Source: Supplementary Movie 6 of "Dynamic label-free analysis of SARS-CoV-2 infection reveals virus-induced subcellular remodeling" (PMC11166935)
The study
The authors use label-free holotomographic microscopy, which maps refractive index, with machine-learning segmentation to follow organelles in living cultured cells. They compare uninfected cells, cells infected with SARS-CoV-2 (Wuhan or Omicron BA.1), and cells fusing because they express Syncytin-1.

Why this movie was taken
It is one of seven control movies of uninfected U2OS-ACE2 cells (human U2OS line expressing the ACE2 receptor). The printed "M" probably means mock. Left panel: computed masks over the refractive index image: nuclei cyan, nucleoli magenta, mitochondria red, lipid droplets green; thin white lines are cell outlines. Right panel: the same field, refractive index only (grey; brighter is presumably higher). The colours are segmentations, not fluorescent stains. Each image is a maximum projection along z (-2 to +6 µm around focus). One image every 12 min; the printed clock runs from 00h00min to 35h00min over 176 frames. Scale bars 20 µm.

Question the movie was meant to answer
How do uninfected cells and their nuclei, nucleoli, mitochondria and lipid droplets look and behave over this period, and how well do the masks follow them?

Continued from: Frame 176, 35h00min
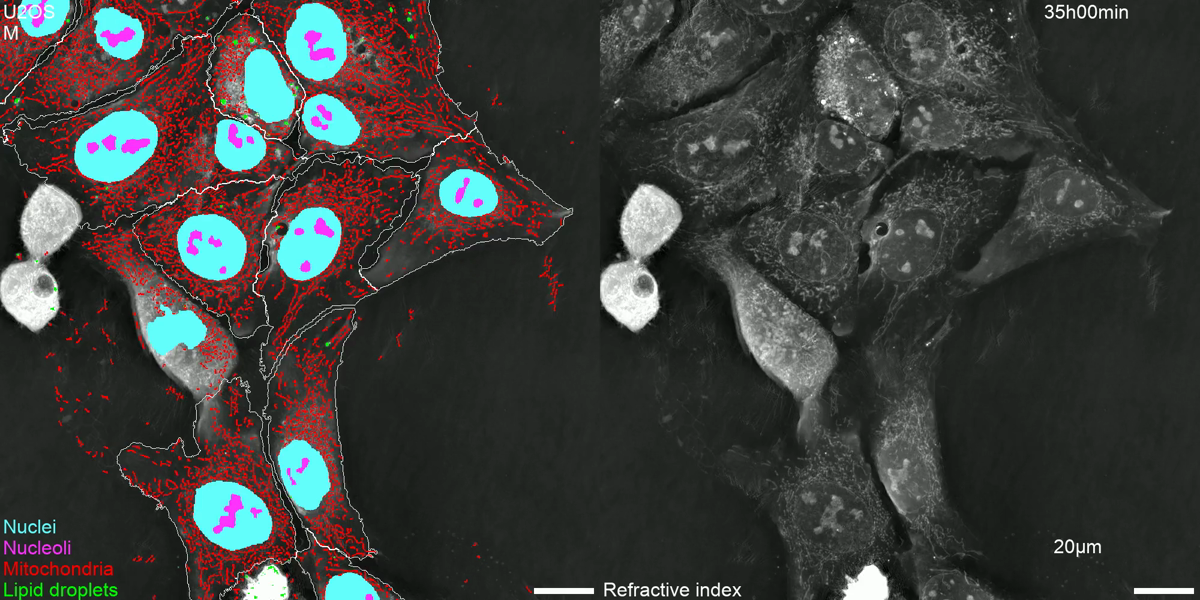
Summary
Uninfected U2OS-ACE2 cells spread, migrate and multiply while keeping separate bodies. Between mitoses, probably actin-driven lamellae claim free ground, and mitochondria follow, presumably along microtubules. Neighbours trade contacts through seams and gaps, and several upper cells move together between 22h36 and 25h36.

At mitosis, cells retract, their nucleoli fade and most round into dense spheres, though one stayed a tethered triangle. They cleave within about 24–36 clock minutes, then respread. Nuclei with nucleoli are usually recognisable within an hour or so. I count twelve divisions, cleaved by 02h36, 04h00, 12h36, 16h24, 16h36, 17h36, 18h36, 27h00, 27h12, two by 33h00, and 34h48, whose daughters are still dense at the end. Another cell is probably entering mitosis at 35h00. The sparse starting group thus becomes a crowded, single-nucleus colony.

Rounded vacuoles grow beside some nuclei, to 5–8 µm; one became lobed and shrank. Two granular cells contract and relax without visibly dividing. At 13h00 the whole field jumps about 8 µm and other uninfected fields break too, so time was probably lost there; cycle lengths across it are uncertain.

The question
The movie answers partly. Cell behaviour is clear: these cells migrate, divide and stay bounded, with no visible fusion. At 09h00 and 22h36, flat cells show one nucleus with several nucleoli, perinuclear mitochondria extending into lamellae, and sharp seams. Lipid droplets stay sparse; their dynamics are hard to judge.

Masks follow flat cells well but fail on dense ones (17h12, 35h00). Metaphase chromosomes were probably called nucleoli (16h12, 27h00, 32h36), nuclear masks merged at 19h00, the granular cell's nucleus was ragged at 22h36, and probable retraction fibres were called mitochondria (35h00). Without independent markers, accuracy is only qualitative; one field cannot establish the norm or show infection differences.

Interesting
First, a large vacuole passes whole to one daughter in the divisions at 12h36 and 34h48 (still visible at 35h00). It probably persists through mitosis as a fluid-filled macropinosome or swollen endosome. The inheritance is clear; the identity is a guess. Dextran uptake, Rab5 or LAMP1 markers, and PIKfyve activation or inhibition could test it.

Second, sisters reach mitosis together. The 16h24 daughters both cleave by 33h00, about 16.5 hours after birth; the 16h36 daughters follow at 34h48 and, probably, just after 35h00; the third-division daughters cleave by 27h00 and 27h12. The first two lineages lie wholly after the 13h00 break. Earlier sister pairs were one and about two hours apart. Similar cycle lengths in sisters are known from many cell types and may reflect inherited regulators (PMC7018508). Confidence is moderate, with few pairs in one field. Tracking many fields with a FUCCI reporter, comparing sisters with unrelated pairs, would test it.

Third, the granular cell never visibly divides while its neighbours do, and stays rich in bright granules, mostly uncalled as droplets (00h00, 35h00). A second granular cell at the lower edge is also not seen to divide, though it was largely out of view before 13h00. They could be arrested, senescent or stressed with lysosome accumulation. I am fairly sure the first did not divide in the recorded frames, but unsure of the cause. LysoTracker, BODIPY, EdU, p21 and senescence-associated β-galactosidase staining would discriminate.

